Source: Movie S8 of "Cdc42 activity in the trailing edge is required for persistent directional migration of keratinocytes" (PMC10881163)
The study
The authors use live sensors, siRNA knockdown and cell tracking to ask where the Rho GTPases Rac1, Rho and Cdc42 are active in migrating normal human epidermal keratinocytes (NHEK), and what Cdc42 does for the cytoskeleton and migration of these cells.

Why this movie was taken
To measure actin movement relative to the substrate with and without Cdc42. Three cells expressing EGFP-Actin (greyscale, TIRF, so only actin near the glass is seen) are shown side by side: non-targeting siRNA (left), Cdc42 siRNA #5 (middle) and Cdc42 siRNA #6 (right), 72 h after siRNA treatment. Cells are on fibronectin; for migration, NHEK were stimulated with EGF for 1 h before imaging. Lower panels: flow vectors computed from the upper panels by spatiotemporal image correlation spectroscopy (STICS) over 100 s windows; arrows give direction, colour codes speed (no colour scale is shown). One frame every 5 s, clock 00:00 to 14:05 min:s. Scale bar 10 µm.

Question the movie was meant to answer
How fast, in which direction and where in the cell does actin flow, and does this differ between control and Cdc42-depleted cells?

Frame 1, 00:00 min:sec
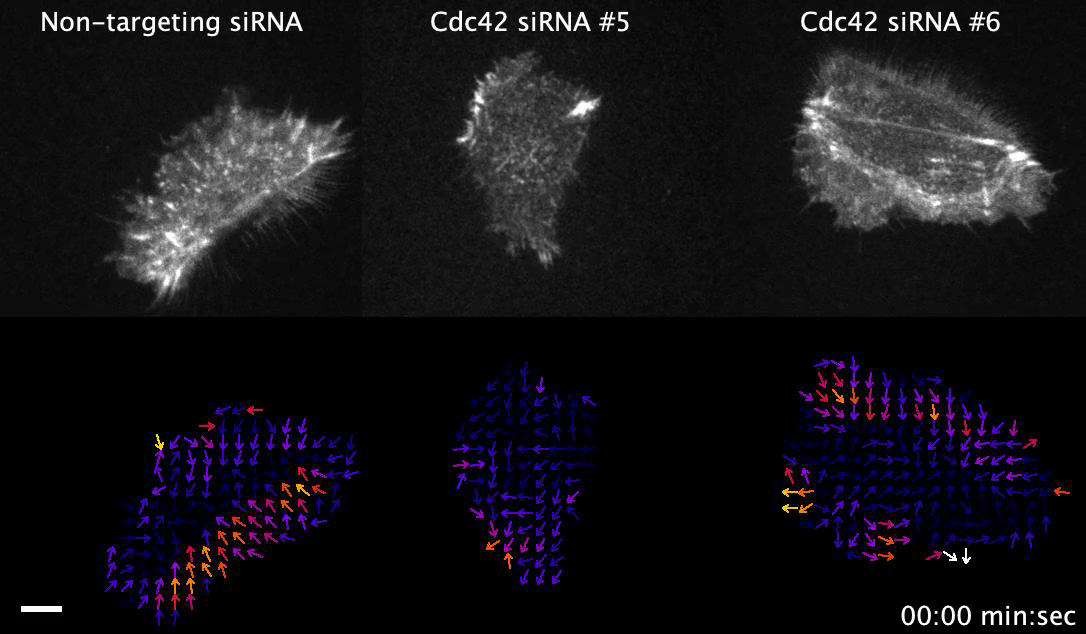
Actin drives keratinocyte migration through two coupled machines. At the front, new filaments assemble against the membrane and tend to slip rearward, while integrin adhesions to fibronectin resist that slippage so that growth becomes protrusion. At the rear, myosin II contraction pulls the cortex forward and frees adhesions. Rac1, Rho and Cdc42 regulate assembly and contraction, and this experiment asks how flow over the substrate changes when Cdc42 is depleted.

The control cell already appears polarized. An actin bundle spans its long, smooth rear margin, where fine retraction fibres still tether it to fibronectin, while the opposite, presumably leading, margin carries short spikes and the basal surface many actin puncta. The strongest coherent flow runs inward from the rear, as expected if the rear is being drawn forward by contraction. Actin near the front moves inward more slowly, consistent with well-gripped adhesions.

The siRNA #5 cell has dense actin at a few edge sites, probably adhesions, and mostly slow flow. The #6 cell has long bundles converging on bright, probably adhesive, corners, and actin flows inward from its fibre-fringed margin, so depletion has not abolished contractile organization here. Isolated fast edge vectors may be correlation noise, and a single cell per condition cannot establish a difference.

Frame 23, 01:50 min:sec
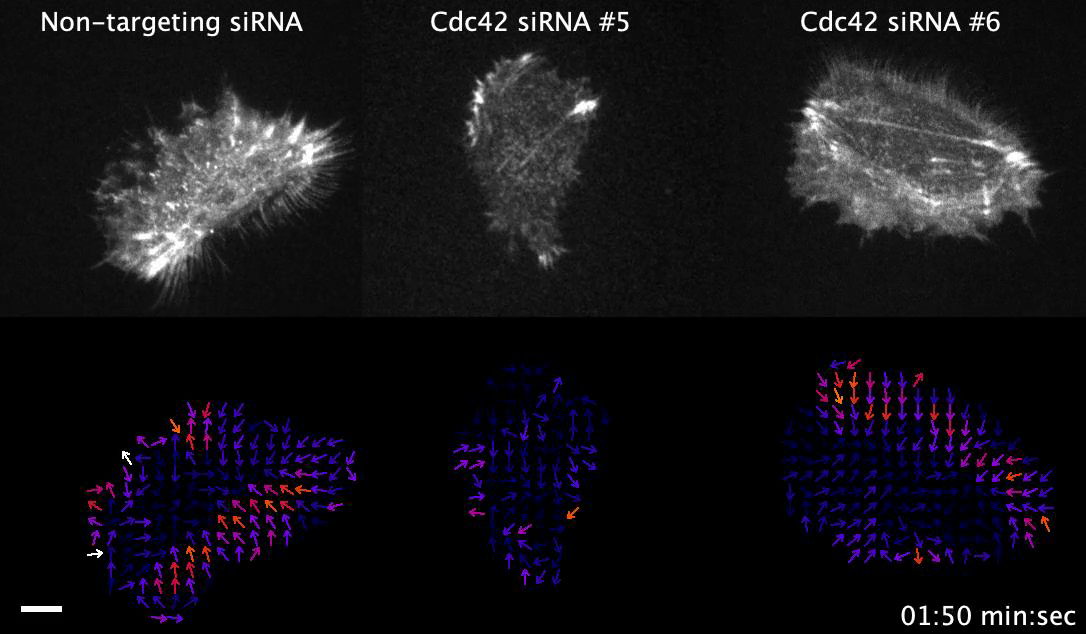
The control cell is now crawling, which confirms the polarity inferred earlier, but its two ends are not yet moving together. The front advances about 7 µm as a ragged edge of faint, partly separate actin patches, while the rear bundle shifts by only about 1 µm and the fibre tips behind it stay put. Rear actin nevertheless keeps moving inward at about 1.4 µm/min. The network is therefore slipping past a nearly anchored margin, pulled by myosin II, fed by new assembly, or both. Fast vectors at the front are mixed, some pointing outward. These may follow the advancing or ruffling edge touching the glass intermittently rather than true forward flow.

The #6 cell shows this rear slippage more clearly. Fine actin in its fibre-fringed margin streams inward at about 3 µm/min while most of that margin moves in by 1 µm or less. The opposite margin spreads by up to 4 µm and fills a notch, with mostly slow flow behind it. Inward flow and protrusion thus stay on opposite sides of this depleted cell.

The #5 cell stays almost in place. Its adhesion-rich side loses its lowest adhesive patches and retracts slightly, and a thin, probably contractile bundle becomes clearer across the centre, yet flow remains slow.

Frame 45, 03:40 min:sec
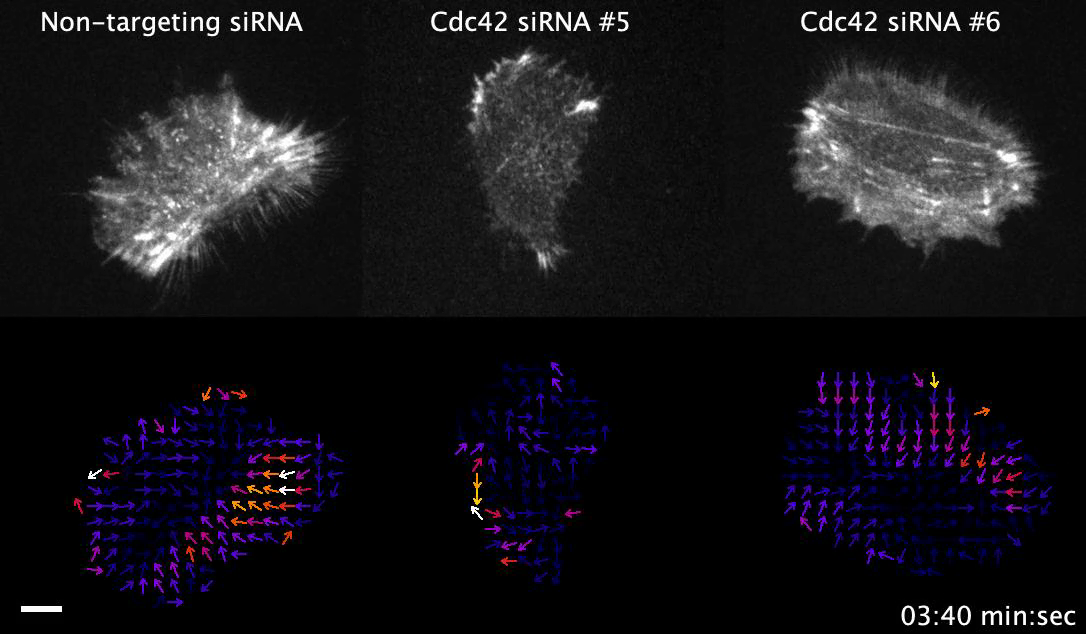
The control cell starts to pull in its rear while its front consolidates. The bundle's middle now moves forward about 6 µm. The separate actin patches at the advancing margin have joined into a more continuous, spiky sheet, as expected if new filaments fill the gaps and adhesions stabilise them. Behind this sheet flow is mostly slow and inward. Rear flow is no longer even. It strengthens progressively near one end of the rear margin, where actin-rich bundles and retraction fibres converge, and points into the cell. Adhesions there may be slipping under myosin II tension, while the bundle's other end has not moved inward.

The #6 cell keeps streaming fine actin inward along its fibre-fringed margin at about 3 µm/min, and its long bundle persists. The middle of the opposite margin advances about 3 µm, leaving points with concave edges between them, a shape suggesting tension between adhesions.

The #5 cell barely moves but rebuilds its adhesive actin. The patch at one shoulder weakens and the row along one side shortens further, while new dense sites form at the broad end and the tail tip condenses. The central bundle has become fainter, so it was transient. One flank draws in by about 1 µm, but its fastest vectors run along or out of the edge and probably do not report real flow.

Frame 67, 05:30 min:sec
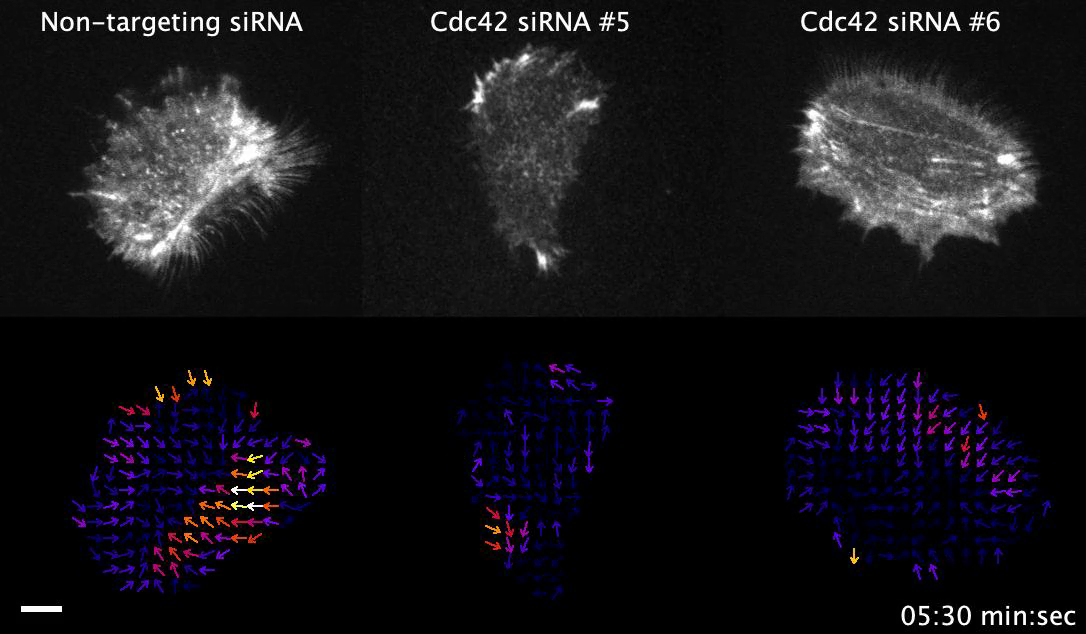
The control cell is now collapsing the end of its rear where flow had been building up. Bundles there compact into a dense actin mass and the body pulls away, leaving long, splayed, partly curved retraction fibres on the fibronectin. Fast inward flow persists here and strengthens along the rest of the rear margin, where the bundle's other end has begun to move in, so adhesions there are probably starting to yield too. Among the fibres left outside, flow slows and becomes mixed, as expected for tethers losing their connection to the moving network. The front extends about 4 µm further as thin actin lobes, and late in the interval flow just behind its edge becomes consistently inward, at about 1 µm/min. That fits retrograde flow in new, weakly gripped protrusions, although retracting ruffles could look similar.

The #5 cell narrows slightly along one flank, where sustained vectors point into the cell, so some of this flow is probably real. Its broad end meanwhile spreads sideways by about 3 µm past the shoulder adhesive patch, which keeps losing actin as the tail tip gains it.

The #6 cell's vectors weaken along its fringed margin, but fine actin there still streams inward at about 3 µm/min, so the rear flow has not clearly eased. Its opposite margin has paused.

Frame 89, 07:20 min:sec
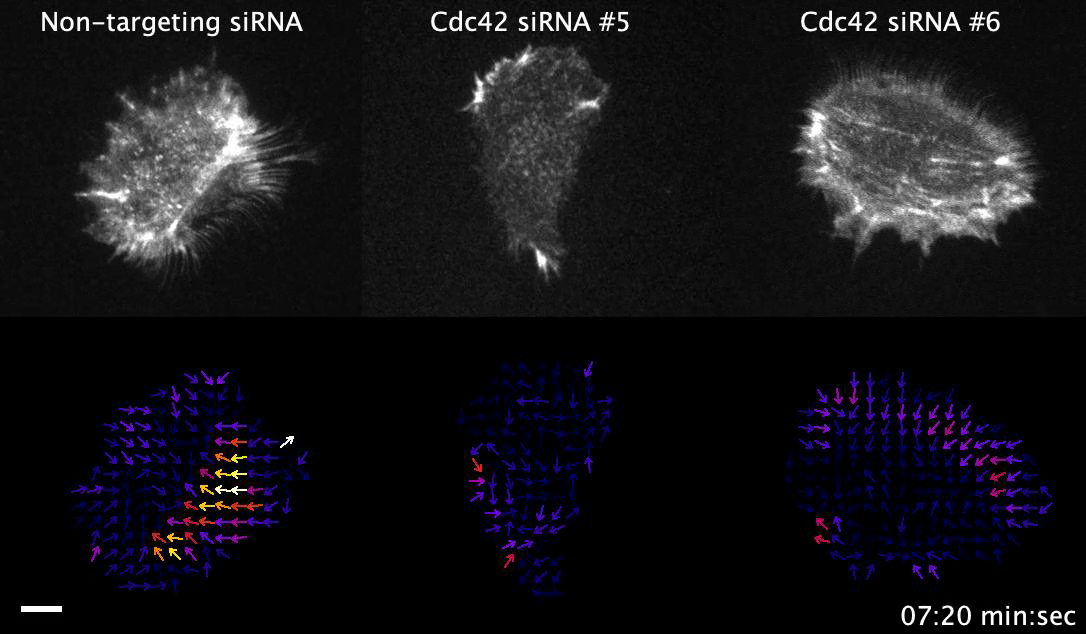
The control cell's front fills in while its rear keeps yielding. The gaps between the front lobes fill with actin, and the fast vectors behind the edge become slower, but fine actin in the uppermost lobe still slips inward at about 1.1 to 1.4 µm/min. Consistently inward movement supports retrograde flow over ruffling. It does not show that adhesions have stopped the slippage, although in other cells new adhesions do slow lamellipodial flow (PMC2535565). A spike at the front, by contrast, has brightened in place, as expected if an adhesion is firming up there. Meanwhile fast flow persists along most of the rear. The bundle's far end, still anchored earlier, slides inward and fades, lengthening the fibre fringe. Adhesions there are probably yielding, though fading could also mean bundle disassembly or lifting out of the TIRF field.

The #6 cell's long bundle becomes fainter and patchier. The adhesive corner at one of its ends loses about a quarter of its dense actin while a neighbouring site gains, so load is perhaps passing to that site. Fine actin keeps streaming inward along the fringed margin at about 3 µm/min. One point on the opposite margin lengthens by about 8 µm while the rest hardly moves.

The #5 cell's flank draws in by up to 3 µm as its flow vectors weaken and shift along the edge. Its shoulder patch dims further and its tail tip condenses.

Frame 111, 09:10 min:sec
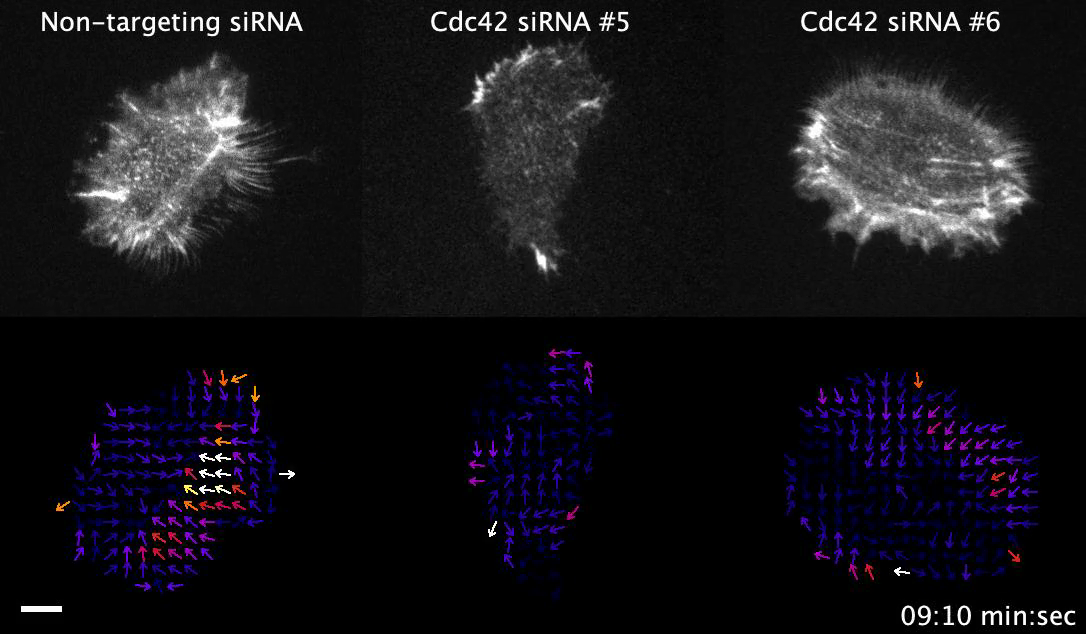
The control cell pulls over a narrower stretch of its rear. Inward flow slows at the bundle's far end, which yielded last, but stays fast in the middle, still fed by the dense actin mass. That mass separates into the bundle's tip and a bright bar at the base of the neighbouring lobe, which may be a new adhesion. As the bundle fades, faint actin occupies the strip between it and the retraction fibres. This strip could be loosened cortex trailing the bundle or new membrane spreading over the fibres; its actin moves inward at about 2 µm/min, so it belongs to the flowing rear network. Beside the dense mass a lobe extends while actin behind its edge keeps slipping inward at about 1 to 1.5 µm/min, so assembly there probably outpaces retrograde flow. The bright spike at the front hardly moves, consistent with a firm adhesion.

The #6 cell fills the concave edges between its points, which become blunter, while its long bundle thins further. Fine actin still streams inward along the fringed margin at about 3 µm/min, so sustained flow does not depend on that bundle.

The #5 cell keeps its side row and tail-tip adhesions, but its shoulder patch fades further, so its grip is being redistributed. Its flank vectors turn outward without matching edge advance, so I would not read them as protrusion.

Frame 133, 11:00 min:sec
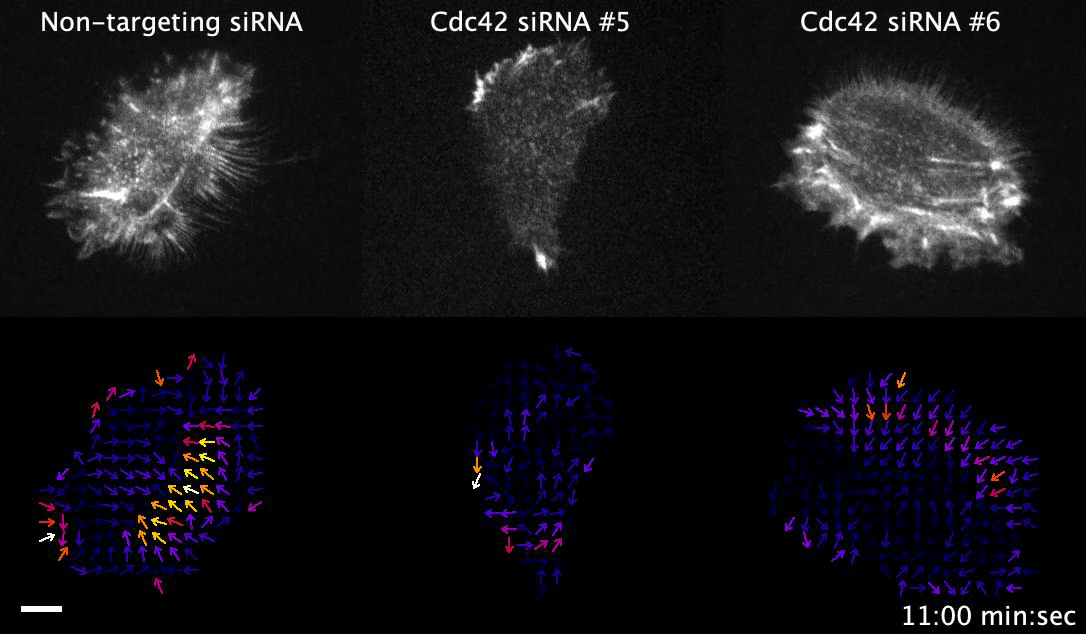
The control cell now combines renewed frontal assembly with a broader rear pull. New actin lobes push out around and past the bright spike, which stays almost fixed while the edge overtakes it, strengthening the case for a firm adhesion. Fast edge vectors point outward as the lobes emerge, then mostly inward, probably because new actin slips rearward before adhesions engage; folding ruffles remain possible. In the lobe beside the dense mass, inward flow falls from about 1.1 to 0.7 µm/min, as expected if grip has improved.

At the rear, the dense mass disperses and peak flow eases, while flow speeds up toward the bundle's far end. The narrowing I described was therefore temporary: tension is probably being shared along the bundle again. Fine actin in the fringe outside the bundle also begins to move faster than the bundle itself.

The #6 cell makes its broadest advance here. Its protrusive margin pushes out by about 4 to 5 µm along much of its length as blunt lobes, with mostly slow flow behind them, while vectors strengthen along part of its fringed margin. The #5 cell's tail tapers slightly and its tail-tip and side-row adhesions hold, but the shoulder patch dims again, and nearby vectors diverge, giving no coherent pull.

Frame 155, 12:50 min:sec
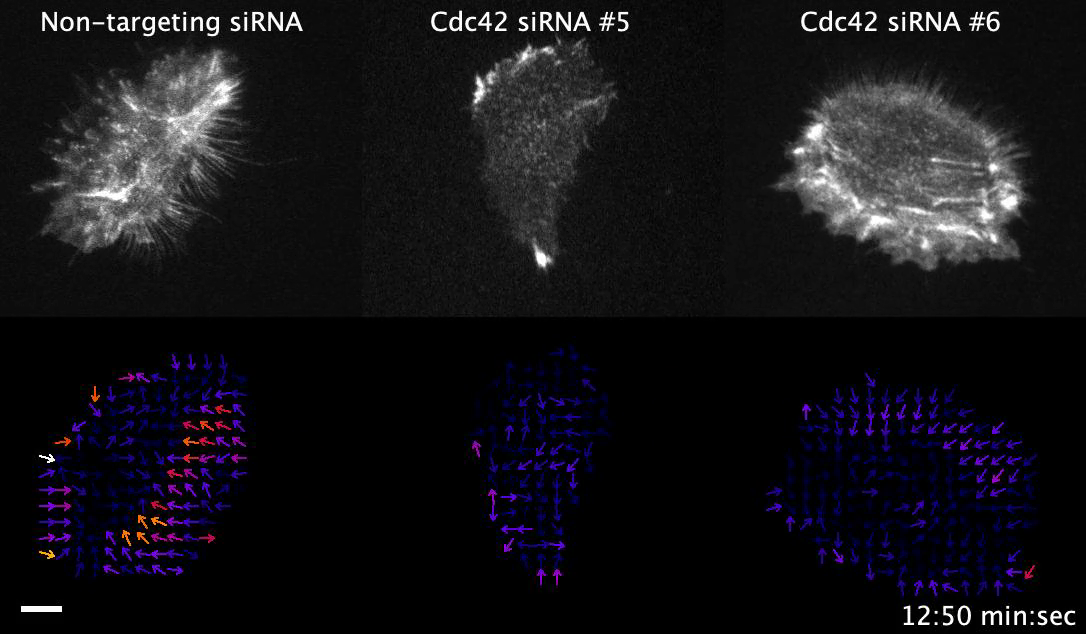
The control cell's rear bundle is coming apart while its front keeps gaining ground. The bundle's vectors slow steadily, most clearly in the middle, as it fades and breaks up. Fine actin in the fringe outside it does the opposite, speeding up to roughly 4 to 5 µm/min inward. Rear flow has therefore not simply relaxed. Probably the bundle, which moved slowly and carried load, is disassembling, and looser actin now streams past it; part of the fading could be actin lifting out of the TIRF field. Moderate inward flow reaches further along the margin toward the end where actin remains densest, and the fibres beside it lengthen.

At the front, separate lobes merge into a broader sheet beyond the bright spike, which still hardly moves. Actin along this edge settles into mostly inward flow even as the edge advances about 4 µm, so assembly probably outpaces retrograde slippage.

The #6 cell's vectors fade along its fringed margin, but fine actin there still streams inward at about 3 µm/min, so this is not evidence that contraction is easing. Actin thickens behind its blunt protrusive lobes, which have nearly stopped advancing. The #5 cell's tail-tip and side-row adhesions hold while its shoulder patch thins to a faint fibre; weak inward flow persists at the tail tip.

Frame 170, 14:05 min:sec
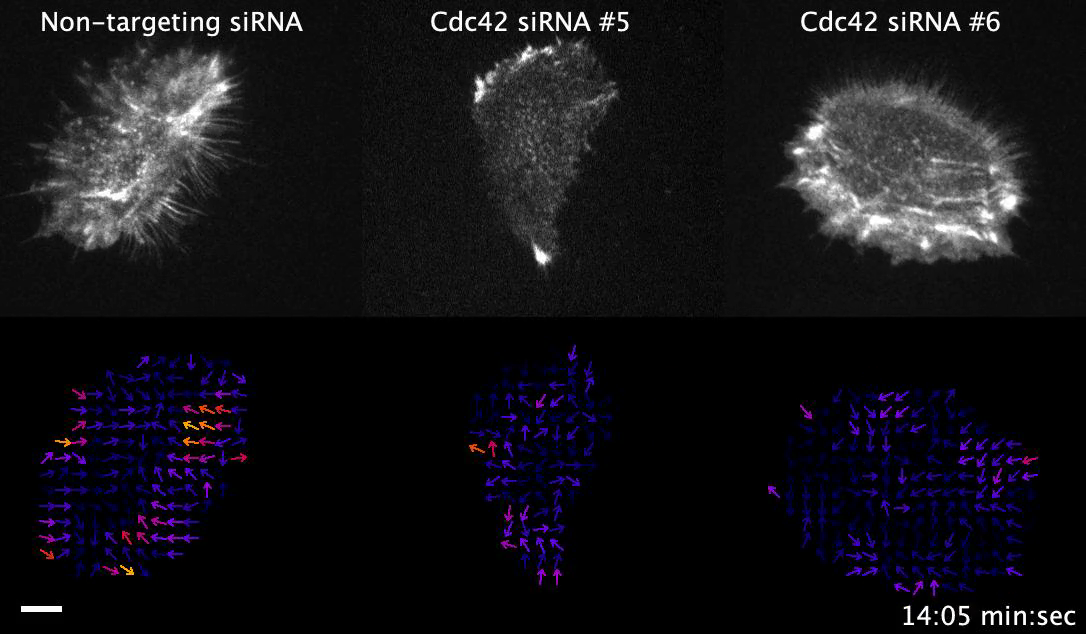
The control cell now retains its compact rear bundle only at the end where actin is densest. Vectors speed up there and ease along the middle and at the end where the dense mass had been, so tension may have shifted to the part of the bundle that still holds together. Fine actin in the rear fringe nevertheless keeps streaming inward at about 4 to 5 µm/min, including along the middle, so the bundle's loss has not stopped rear flow. At the front, thin actin spikes reach well beyond the lobes. Behind them actin still slips inward, but mostly more slowly, as expected if adhesions grip the network.

The #6 cell's vectors weaken along much of its fringed margin but strengthen near one adhesive corner. Fine actin there still moves inward at about 2.5 to 3.6 µm/min although the edge hardly moves, so this is sustained retrograde flow rather than translation of the cell. Its protrusive margin has stalled, drawing back slightly in places.

The #5 cell's shape is stable, with weak inward flow at the tail. One fast flank vector flips from outward to inward without edge movement, so it is probably noise. The vectors are slower than the control's in both depleted cells, but #6 keeps brisk fringe flow, and one cell per condition cannot show what Cdc42 loss causes.

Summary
Keratinocytes migrate by assembling actin against integrin grip at the front while contraction, probably by myosin II, draws the rear forward. The control cell was polarized at 00:00, with inward flow fastest along its rear bundle. Its front led at first, advancing about 7 µm by 01:50 while the rear was nearly still. By 03:40 its front patches had joined and rear flow had focused at one end. By 05:30 that end was collapsing, leaving long retraction fibres, and by 07:20 the pull had spread along the rear as adhesions probably yielded. By 11:00 the front was advancing past a fixed actin spike. By 14:05 the bundle had largely broken up except near its densest end, while fine actin in the rear fringe streamed inward faster than before. The cell had crawled about 22 µm.

The #6 cell moved about 5 µm. Fine actin streamed steadily inward from its fibre-fringed margin, and its opposite margin spread from points into blunt lobes, mainly before 03:40 and from 07:20 to 11:00. The #5 cell moved about 4 µm, narrowing into a tapered tail and redistributing its adhesive actin, with mostly slow, incoherent flow.

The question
The movie answers this partly. Actin flows mainly inward, fastest at the fringed rear and slowest centrally. Following fine actin features against the scale bar, flow in the control's outer rear is typically 1 to 2 µm/min, reaching 4 to 5 µm/min in parts of the fringe after 12:00; front flow is mostly 0 to 1 µm/min inward. In #6 the outer 5 µm of the fringe flows at about 2 to 3.4 µm/min throughout, while most of that edge moves only 1 to 5 µm in 14 min. This is true retrograde flow, not forward movement of the body. In the control, by contrast, the rear itself advances about 1.7 µm/min overall, so part of its flow is translation. #5 lacks sustained coherent flow, though it is dim and small flows could be missed.

The vectors suggest slower flow in both depleted cells, but fine-feature motion does not support that for #6. Superimposed flows at different scales are hard to separate by STICS alone (PMC11987581), so the vectors may mix the bright bundle with faint streaming actin. The two depleted cells differ and there is one per condition, so no effect of Cdc42 can be concluded. Isolated edge vectors are unreliable.

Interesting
1. The control cell's spike brightens in place and stays almost fixed from 03:40 to 14:05 while the edge passes it. It may be a firm adhesion that became a traction site. I am fairly sure it is stationary, less sure what it is. Paxillin imaging with traction force microscopy would test this.

2. The control cell's fastest rear flow shifts along the bundle as parts compact, slide and fade, and fringe actin speeds up as the bundle breaks apart. The bundle may carry load that restrains the looser network, with adhesions failing in sequence. I am moderately sure of the shift and the speed-up but guessing at the mechanism. Image myosin II and vinculin together, then cut the bundle by laser or inhibit myosin acutely.

3. The depleted cells still remodel their adhesive actin. In #5 a bright shoulder patch loses about 85% of its dense actin while the tail tip gains more than threefold. In #6 one corner loses about 80% while its neighbour gains more than threefold. Cdc42 loss therefore has not frozen these sites, but it may weaken the coupling of rear flow to movement: #6 streams actin inward for 14 min and hardly travels. My confidence in that cause is low, since cell variability or knockdown level could explain it. Comparing fringe flow with migration speed in many cells, with siRNA-resistant Cdc42 rescue, would test it.

